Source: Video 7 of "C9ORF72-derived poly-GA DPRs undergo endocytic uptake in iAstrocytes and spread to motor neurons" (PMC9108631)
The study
The GGGGCC repeat expansion in C9ORF72, a genetic cause of ALS/FTD, is translated into dipeptide repeat proteins. The authors make recombinant, dye-labelled poly-GA (34 repeats) as oligomers or fibrils, add it to the medium of cultured cells and follow what happens to it.

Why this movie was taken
It belongs to the live imaging of primary mouse cortical neurons (wild-type C57BL/6 embryos) grown in microfluidic chambers and given 1 µM poly-GA on the soma side. Single panel showing axons. Magenta: poly-GA, labelled in the frame as oligomers (ATTO550 dye). Green: LysoTracker Green, a dye for lysosomes. Magenta and green together appear white. White arrowheads, added by the authors, mark what they label axonal swellings. The methods give Airyscan imaging at 1.5 Hz for 2 min, 63× objective, for such neurons after 12 days in culture; it is not certain that this applies to this file. No clock or scale bar is visible.

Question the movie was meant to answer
How are the poly-GA and LysoTracker signals distributed relative to each other along the axons and at the marked swellings, over time?

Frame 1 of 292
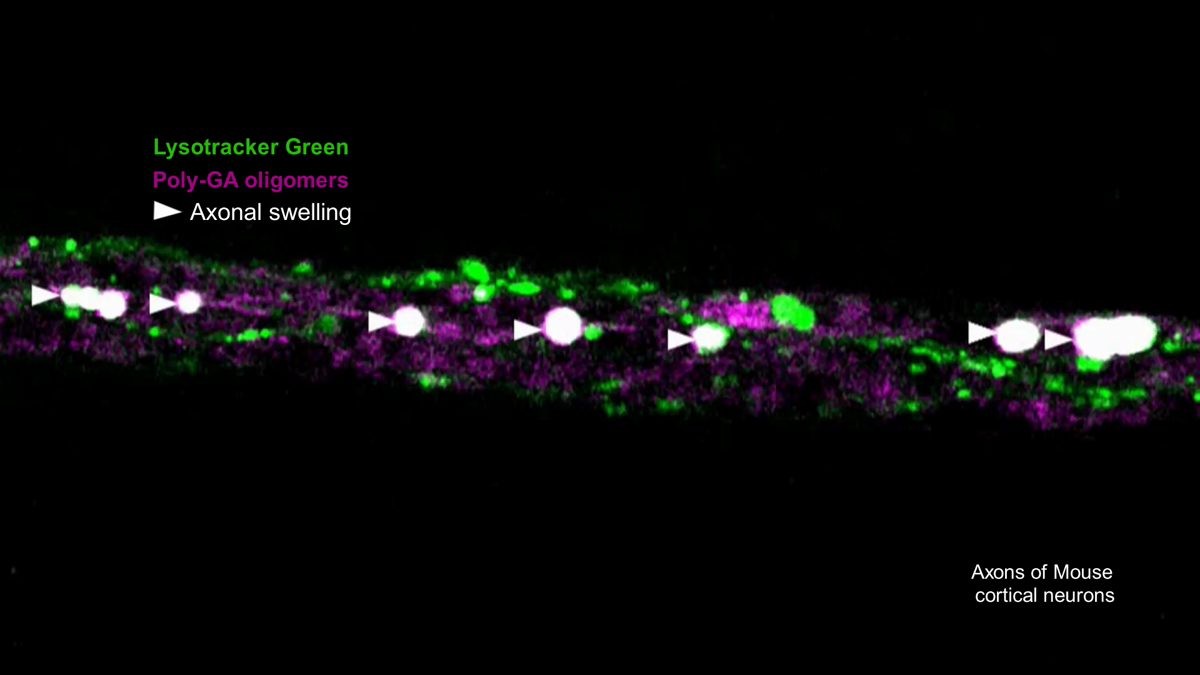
Cortical axons run here as a bundle in the microfluidic chamber, with no cell body in view. In axons generally, autophagosomes form mainly at terminals, endocytic cargo passes from early to late endosomes, and dynein carries both along microtubules toward the soma as they mature, while kinesins carry other lysosome-related organelles outward (PMC8932522). LysoTracker accumulates in any acidic compartment, so it reports low pH rather than degradative capacity. Poly-GA was given on the soma side, so the movie probes whether peptide that reaches the axons travels with these organelles or collects with them.

Already, poly-GA exists in two states: a faint, grainy signal along most of the bundle, and dense deposits at the seven marked swellings, where LysoTracker coincides with it. Probably acidic organelles loaded with peptide have piled up there, though saturated signal hides whether peptide lies inside them or packed around them. Many smaller acidic organelles between the swellings carry little detectable poly-GA, and one large acidic body sits beside a poly-GA-rich patch with little overlap, so the association is selective. The swellings could reflect stalled transport or ordinary varicosities; one frame cannot show which, nor whether poly-GA caused them.

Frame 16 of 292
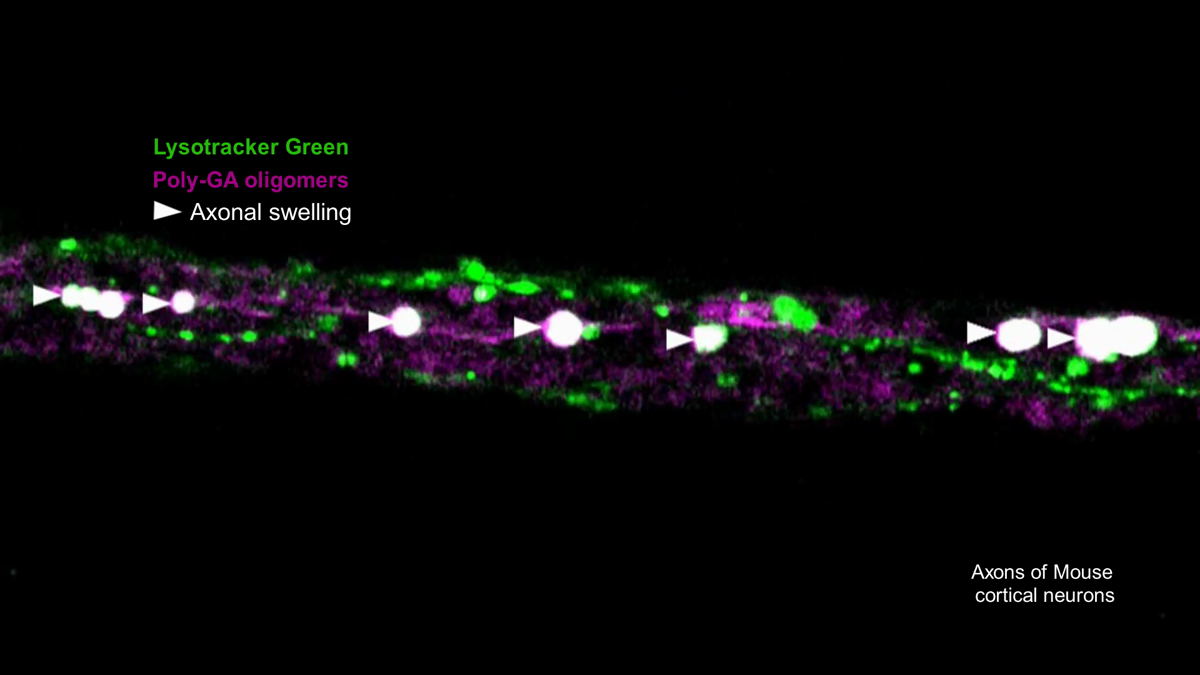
The axons are moving small acidic organelles while the poly-GA-rich swellings stay essentially in place. Along the lower edge of the bundle, a LysoTracker-positive pair travels past the third swelling toward the second, advancing little at first, then further, then slowing. Another small organelle follows more slowly. Between the second and third swellings, a cluster resolves into several puncta that head off toward the second one after another, while one larger organelle stays parked. This uneven movement fits microtubule motors that pause or detach, but the soma's direction is unmarked, so I cannot call it retrograde. None of these moving organelles carries poly-GA clearly above the surrounding axons.

The swellings keep their size and shift only slightly, and an acidic organelle stays against the fourth one throughout. Their contents therefore look retained, perhaps too bulky to move or held in a narrow axon. A thin poly-GA thread with little LysoTracker, now clearer, runs between the third and fourth swellings and beyond, suggesting they are beads on one axon. Because the moving organelles may belong to neighbouring axons, their motion does not show that cargo can pass a swelling.

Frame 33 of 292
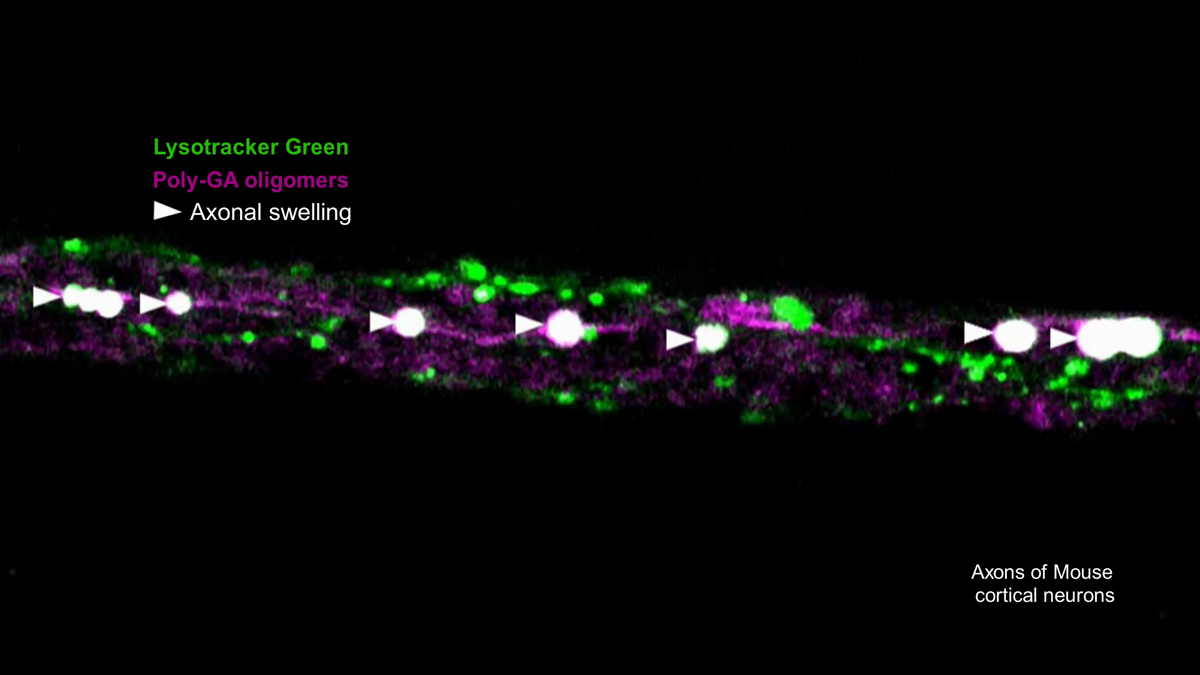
The axons keep carrying acidic organelles past the stationary swellings in short, uneven runs. Along the upper edge, one LysoTracker-positive organelle that has left the vicinity of the fifth swelling heads toward the fourth, quickly at first and then more slowly, with no clear poly-GA. The lower-edge pair almost stops, then resumes its travel toward the second swelling and ends as a single resolvable punctum, which could mean overlap or fusion. Both go the same way, consistent with shared motor-driven transport, but the soma's direction remains unmarked. During the pause the pair's trailing member turns pale, with poly-GA above its surroundings, then loses that look as it moves on; it may carry some peptide, or have crossed peptide in a neighbouring axon. Below the sixth and seventh swellings, acidic clusters rearrange with little net travel, so motion there is more local.

The swellings keep their overlapping poly-GA and LysoTracker signals, with no visible release or delivery, though saturation could hide small exchanges. The second and third creep slightly apart, which whole-field drift cannot explain; slow bead movement or axon flexing could. A faint poly-GA thread between them hints that the beaded axon extends this far.

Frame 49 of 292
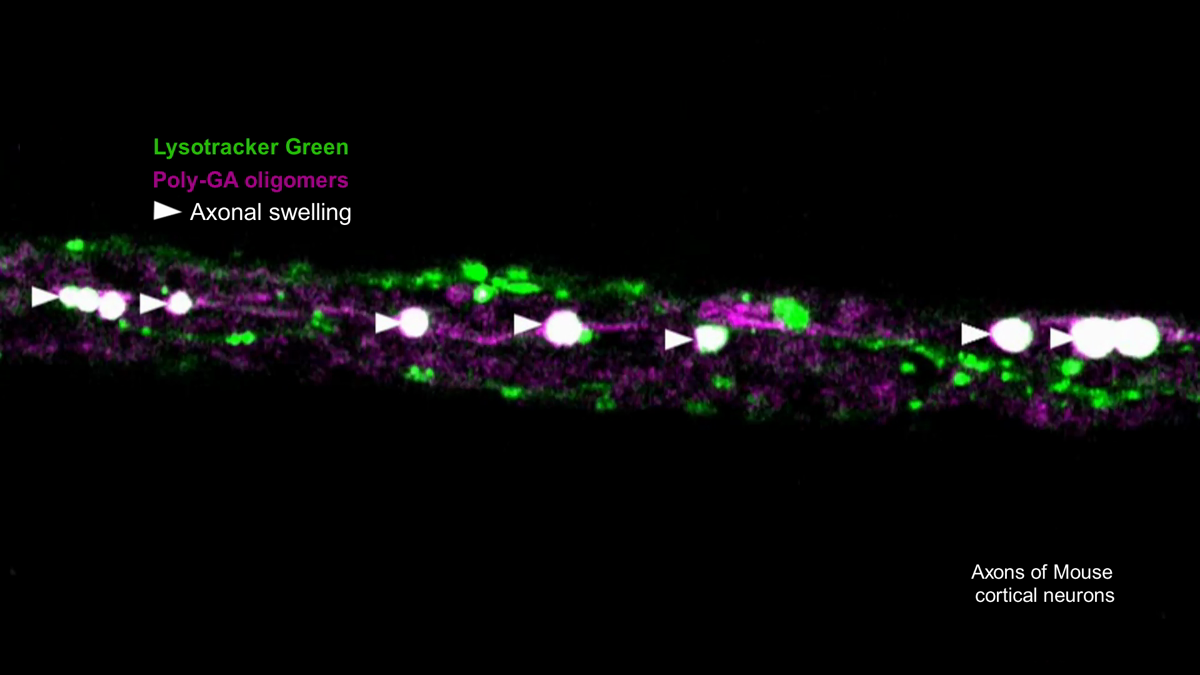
The axons keep moving acidic organelles in one direction, in runs broken by pauses. The organelle that earlier left the fifth swelling creeps up to a slower one on the upper edge, appears to overtake it, then runs quickly into the cluster above the fourth swelling. On the lower edge, one punctum accelerates toward a parked one between the second and third swellings, overlaps it for a few frames, and reappears as a touching partner on the far side, nearer the second swelling, while a body stays in the parked position. It has therefore probably slid past rather than fused. Another small punctum runs past the fourth swelling to a group below the third. Unequal motor engagement, tethering or separate axons could explain these differences. These travellers show no clear poly-GA.

By contrast, an unmarked organelle above the third and fourth swellings has a pale, poly-GA-positive centre and stays beside a poly-GA-rich, weakly acidic body. Peptide overlap therefore extends beyond the marked swellings, again in a nearly immobile compartment. The third swelling creeps further from the second, and the seventh's lobes separate slightly, so the retained contents are not rigidly fixed.

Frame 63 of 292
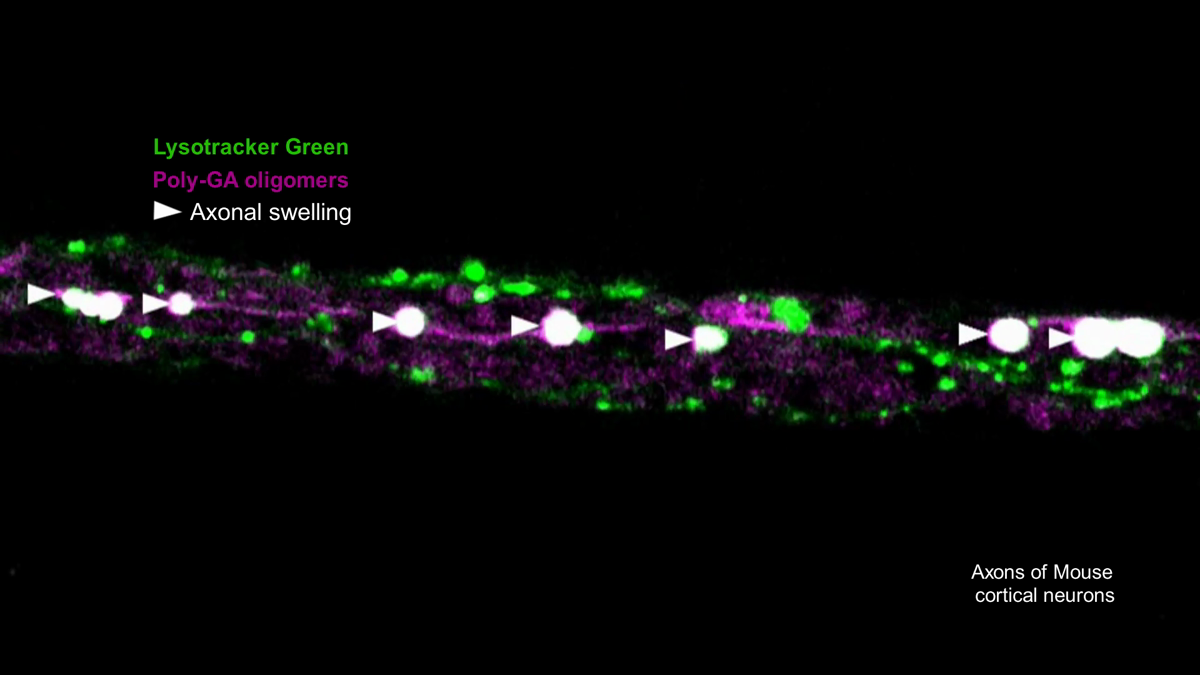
The axons now show peptide and acidity moving together. A small LysoTracker-positive organelle separates from the rim of the seventh swelling and crosses the gap to the sixth, slowly, then in a hop. Midway it carries poly-GA well above the faint thread it follows, so at least one mobile acidic organelle probably bears peptide. It may have left the seventh swelling, or come from behind it.

Near the second swelling the doublet comes apart: one member moves off, slowly and then faster, past that swelling toward the first, while its partner stays. Contact there was docking or a chance overlap between axons rather than fusion. On the upper edge, an organelle merges optically with a large, stationary acidic body above the third and fourth swellings, and a similar punctum emerges ahead and continues, which suggests transit past a parked organelle. On the lower edge, another sprints to the group below the third swelling and stalls, so motors or tethers probably differ among organelles. These three show no detectable poly-GA.

The swellings and the pale organelle stay put, while the first swelling's lobes crowd closer, consistent with local rearrangement.

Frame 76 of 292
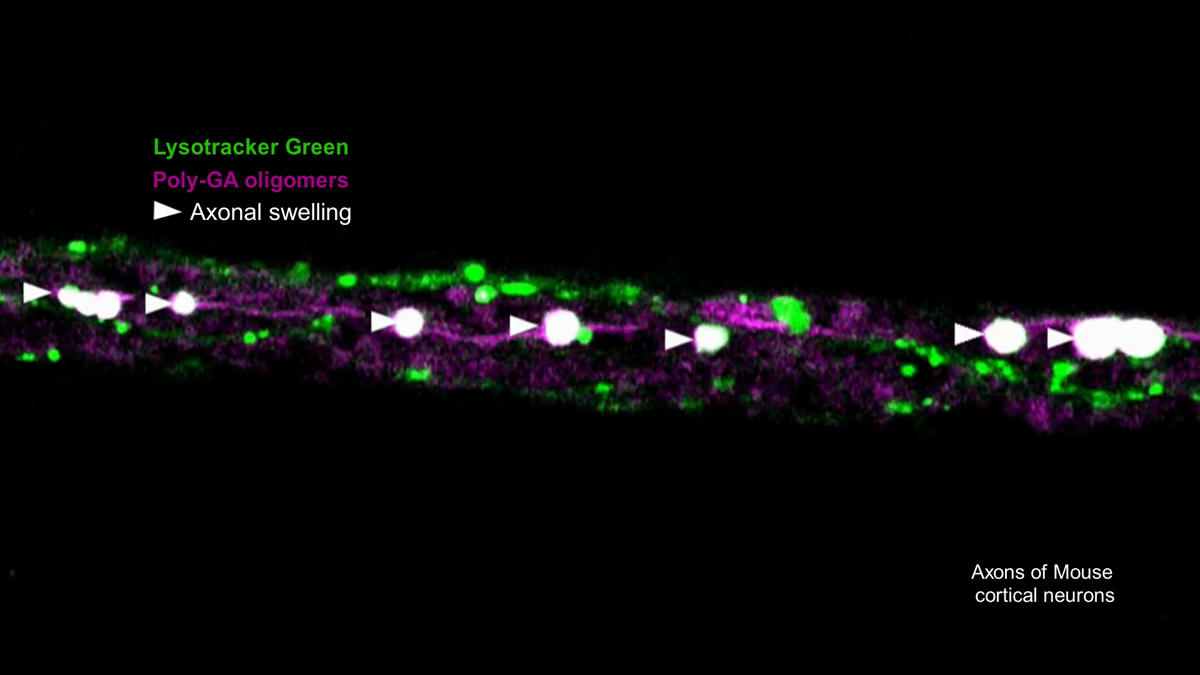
The axons now show acidic organelles moving both ways, so traffic in this bundle is not one-way. Along the lower edge, a LysoTracker-positive organelle enters below the first swelling and runs toward the second, fast at first, then stalls; another appears behind it. Most others still go the opposite way: one on the upper edge leaves the cluster between the third and fourth swellings and later halts, and another moves from below the sixth swelling to the lower edge. Opposing motors, kinesin and dynein, are the likely basis, although opposite orientation of neighbouring axons could give the same picture. These travellers carry no clear poly-GA.

The peptide-bearing organelle that crossed from the seventh swelling reaches the sixth. It merges with the near rim, then shows as a small bulge that passes over the upper rim to the far side within a few frames. Travel around or over the swelling explains this better than immediate capture, and it suggests that organelles can get past such a site. Its own peptide cannot be judged against the swelling's saturated signal, and no clear departure is seen. Otherwise the peptide-rich swellings stay in place.

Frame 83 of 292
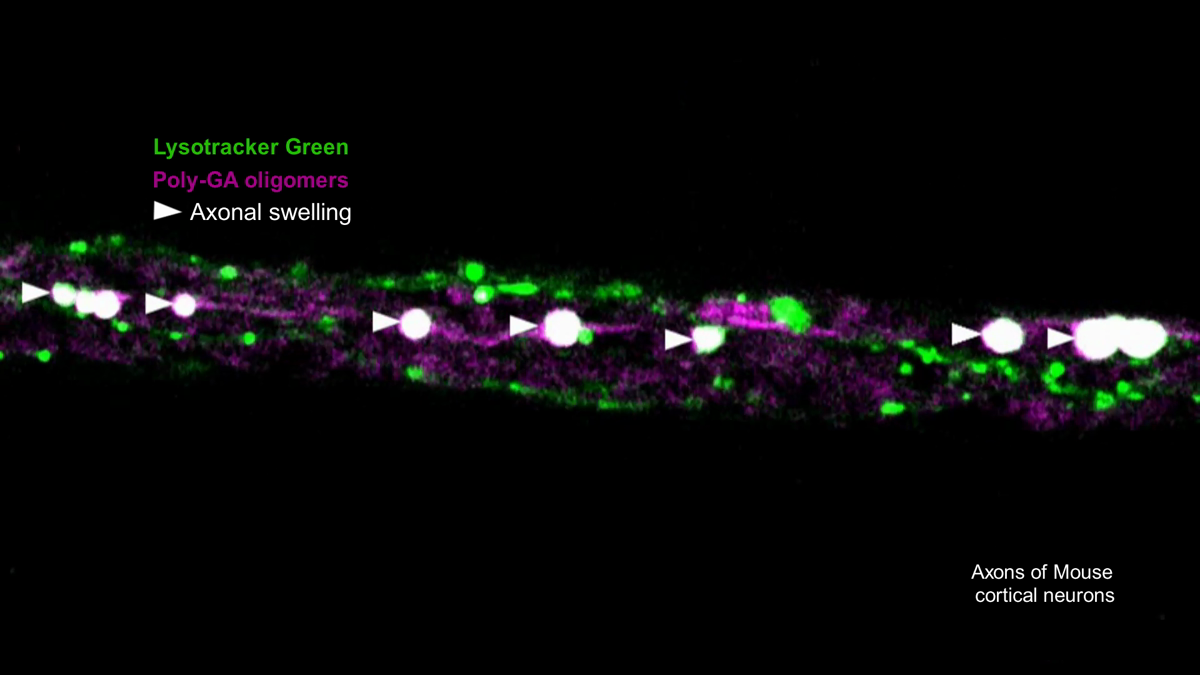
The axons give a clearer case of moving acidic organelles getting past parked ones without lasting capture. Below the line of swellings, a small LysoTracker-positive organelle closes on a larger stationary one between the second and third swellings, overlaps it briefly, then emerges ahead and speeds up as it passes below the second. The parked partner hardly moves. On the upper edge, another organelle starts slowly, accelerates past a dim, stationary acidic body, and leaves it behind. Both separations again argue against stable fusion. Each traveller probably has its own active motors while its neighbour is tethered, or the pairs lie in adjacent axons. Neither traveller carries detectable poly-GA.

In the first swelling, the end lobe now pulls away from the other two, reversing the earlier crowding, while the third swelling creeps further from the second. The peptide-rich contents can therefore shift locally, but no peptide-bearing organelle is seen leaving on a sustained run.

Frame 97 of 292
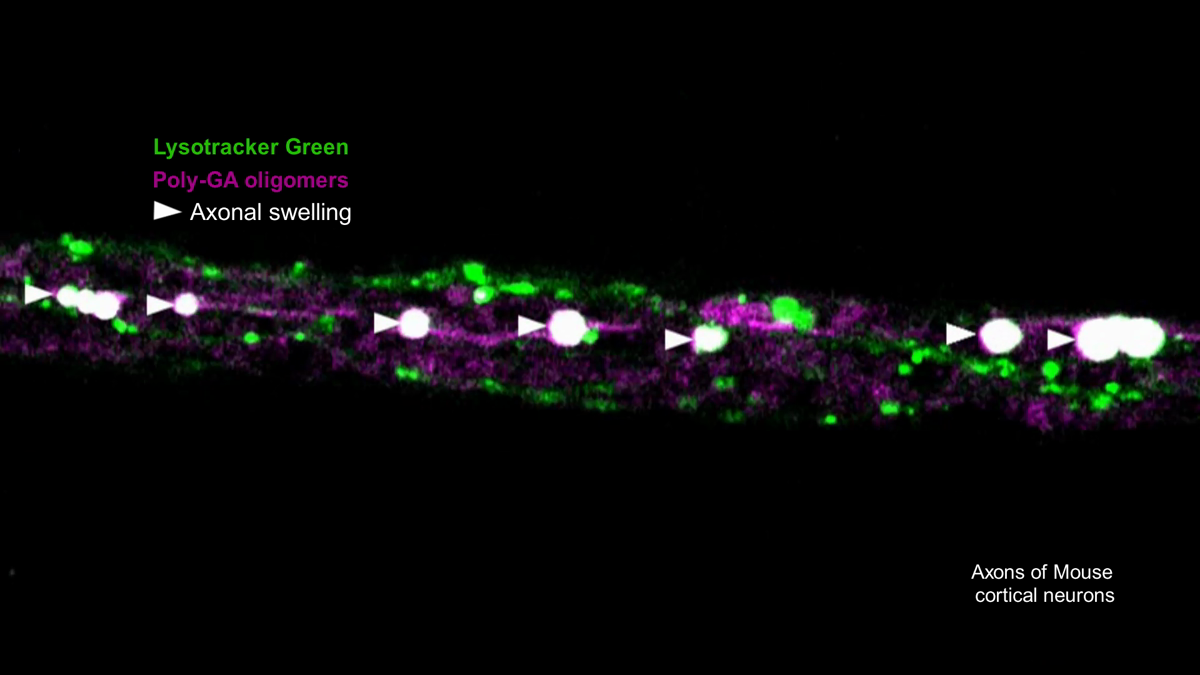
The axons now show an acidic organelle apparently reversing on a single track. At the lower edge below the first swelling, a LysoTracker-positive punctum advances toward the second, turns around, backs off slowly, then runs out of view. If it is one organelle, kinesin and dynein probably both act on it, which makes opposite orientation of neighbouring axons less necessary as an explanation for two-way traffic.

Other organelles meet parked ones. On the upper edge, one sprints past the second swelling, stalls, then joins a stationary pair above the first. Below, a smaller one reaches another parked organelle and stays distinct, suggesting docking or proximity rather than fusion. Before the sixth swelling, a small punctum with faint poly-GA jumps into a parked pair; just afterward a LysoTracker-positive punctum without detectable poly-GA emerges ahead and speeds off. They may be one organelle that passed through, with the faint peptide only background, or two different ones. Another acidic organelle emerges from the sixth swelling's upper rim and drifts toward the fifth without clear poly-GA, so organelles do leave the swelling's surface.

The first swelling's lobes crowd together again, so its peptide-rich contents jostle back and forth.

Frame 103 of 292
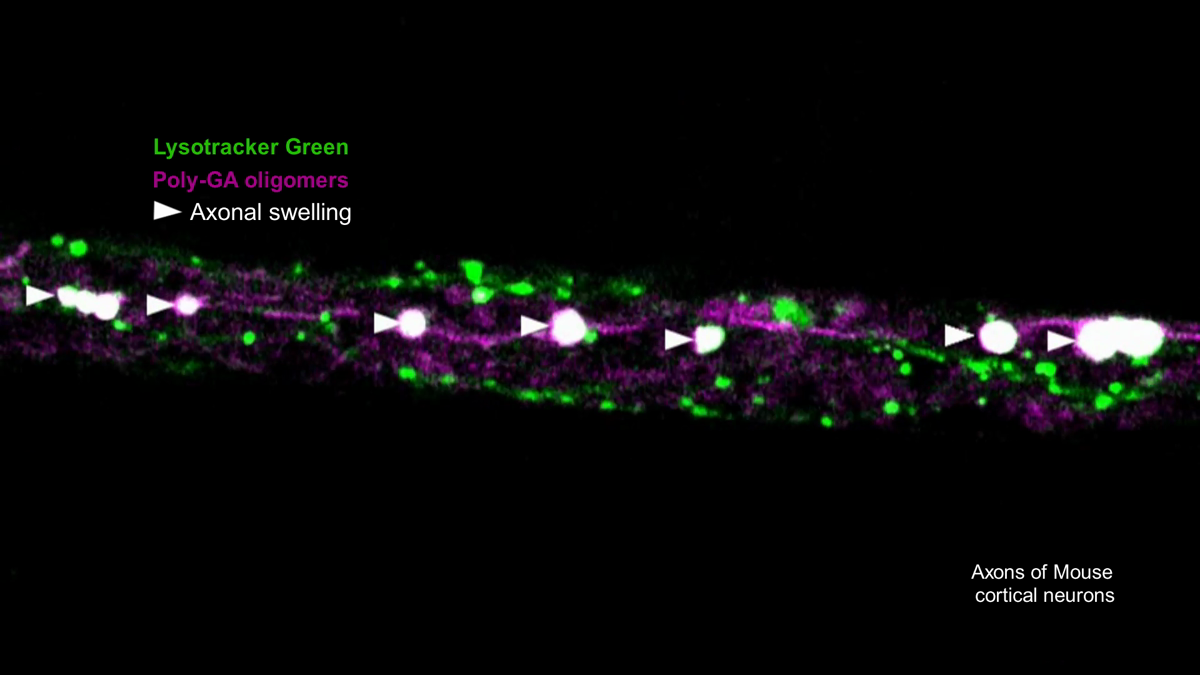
The axons carry another peptide-bearing acidic organelle, this time away from any thread. Below the gap between the sixth and seventh swellings, a small LysoTracker-positive punctum runs toward the fifth for a few frames and stops abruptly under the sixth. Poly-GA moves with it and stays on it after it parks over nearly empty background, so overlap with a stationary deposit is unlikely. Other acidic organelles of equal brightness show almost no poly-GA, so dye bleed-through is unlikely too. Peptide can therefore ride on or in an organelle small enough for fast transport. A second small pale punctum settles between the two swellings.

Just before the sixth swelling, an organelle without detectable poly-GA shows a pause-and-hop pattern: it holds still, jumps past a parked neighbour, then stops, as expected from a brief motor-driven run followed by detachment or tethering. Above the first swelling, a LysoTracker-positive group resolves into two bodies, again favouring proximity over stable fusion.

Poly-GA threads become clearer between the third and fourth swellings, past the fifth, and from the sixth to the seventh, supporting beads along continuous axons. Because detail sharpens abruptly across the bundle in the last frame, this is not new peptide arriving.

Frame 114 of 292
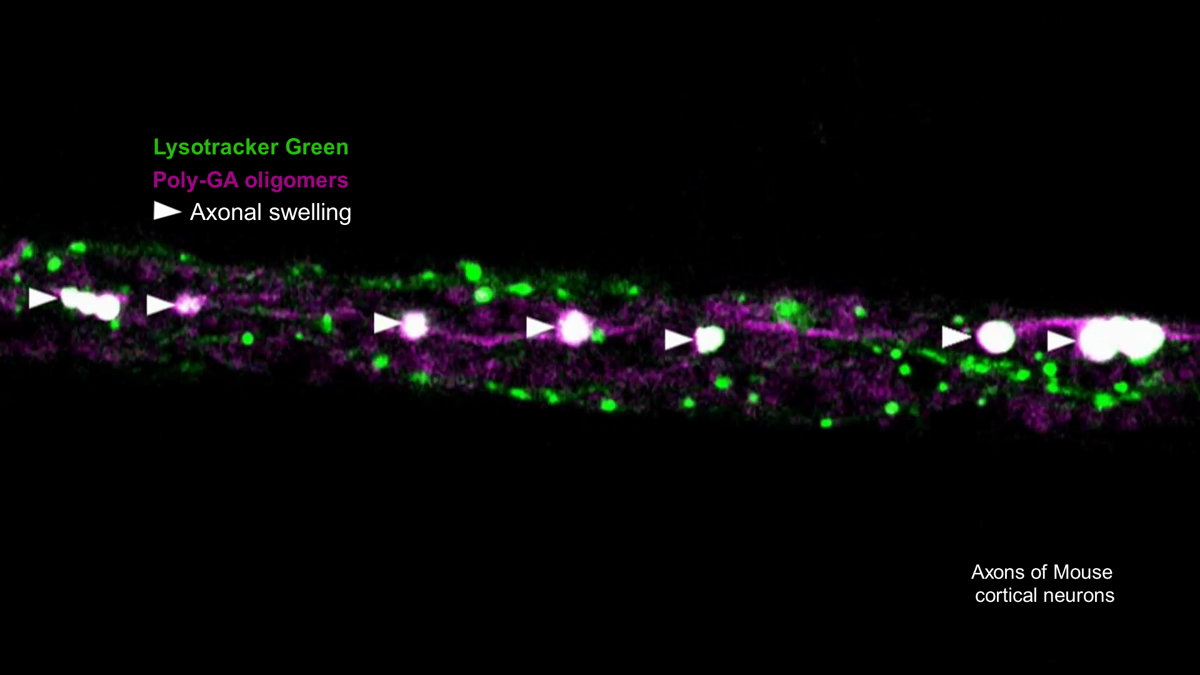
The axons now show a small LysoTracker-positive organelle leaving the sixth swelling: it appears at the rim nearest the upper edge, just as focus changes, and drifts steadily toward the fifth. It may or may not be one that reached this swelling earlier, but it again favours passage over or around the swelling. Poly-GA on it is faint and hard to separate from the swelling and nearby axons. By contrast, the peptide-bearing organelle that stopped below the sixth swelling stays parked with both signals.

Below the third swelling, an organelle that had been almost parked gradually accelerates toward the second, with a dimmer one following, as if motors were engaging after a pause. Above the first swelling, one acidic body resolves into two; one part moves off while the other stays, again favouring docking or overlap.

The fourth swelling creeps away from the third together with its adjoining acidic organelle, while the fifth hardly moves, so those two are probably in one axon or tethered. The second swelling has been dimmer since the refocusing and flickers from frame to frame, mainly in LysoTracker, so focus explains this more simply than peptide loss or rising pH.

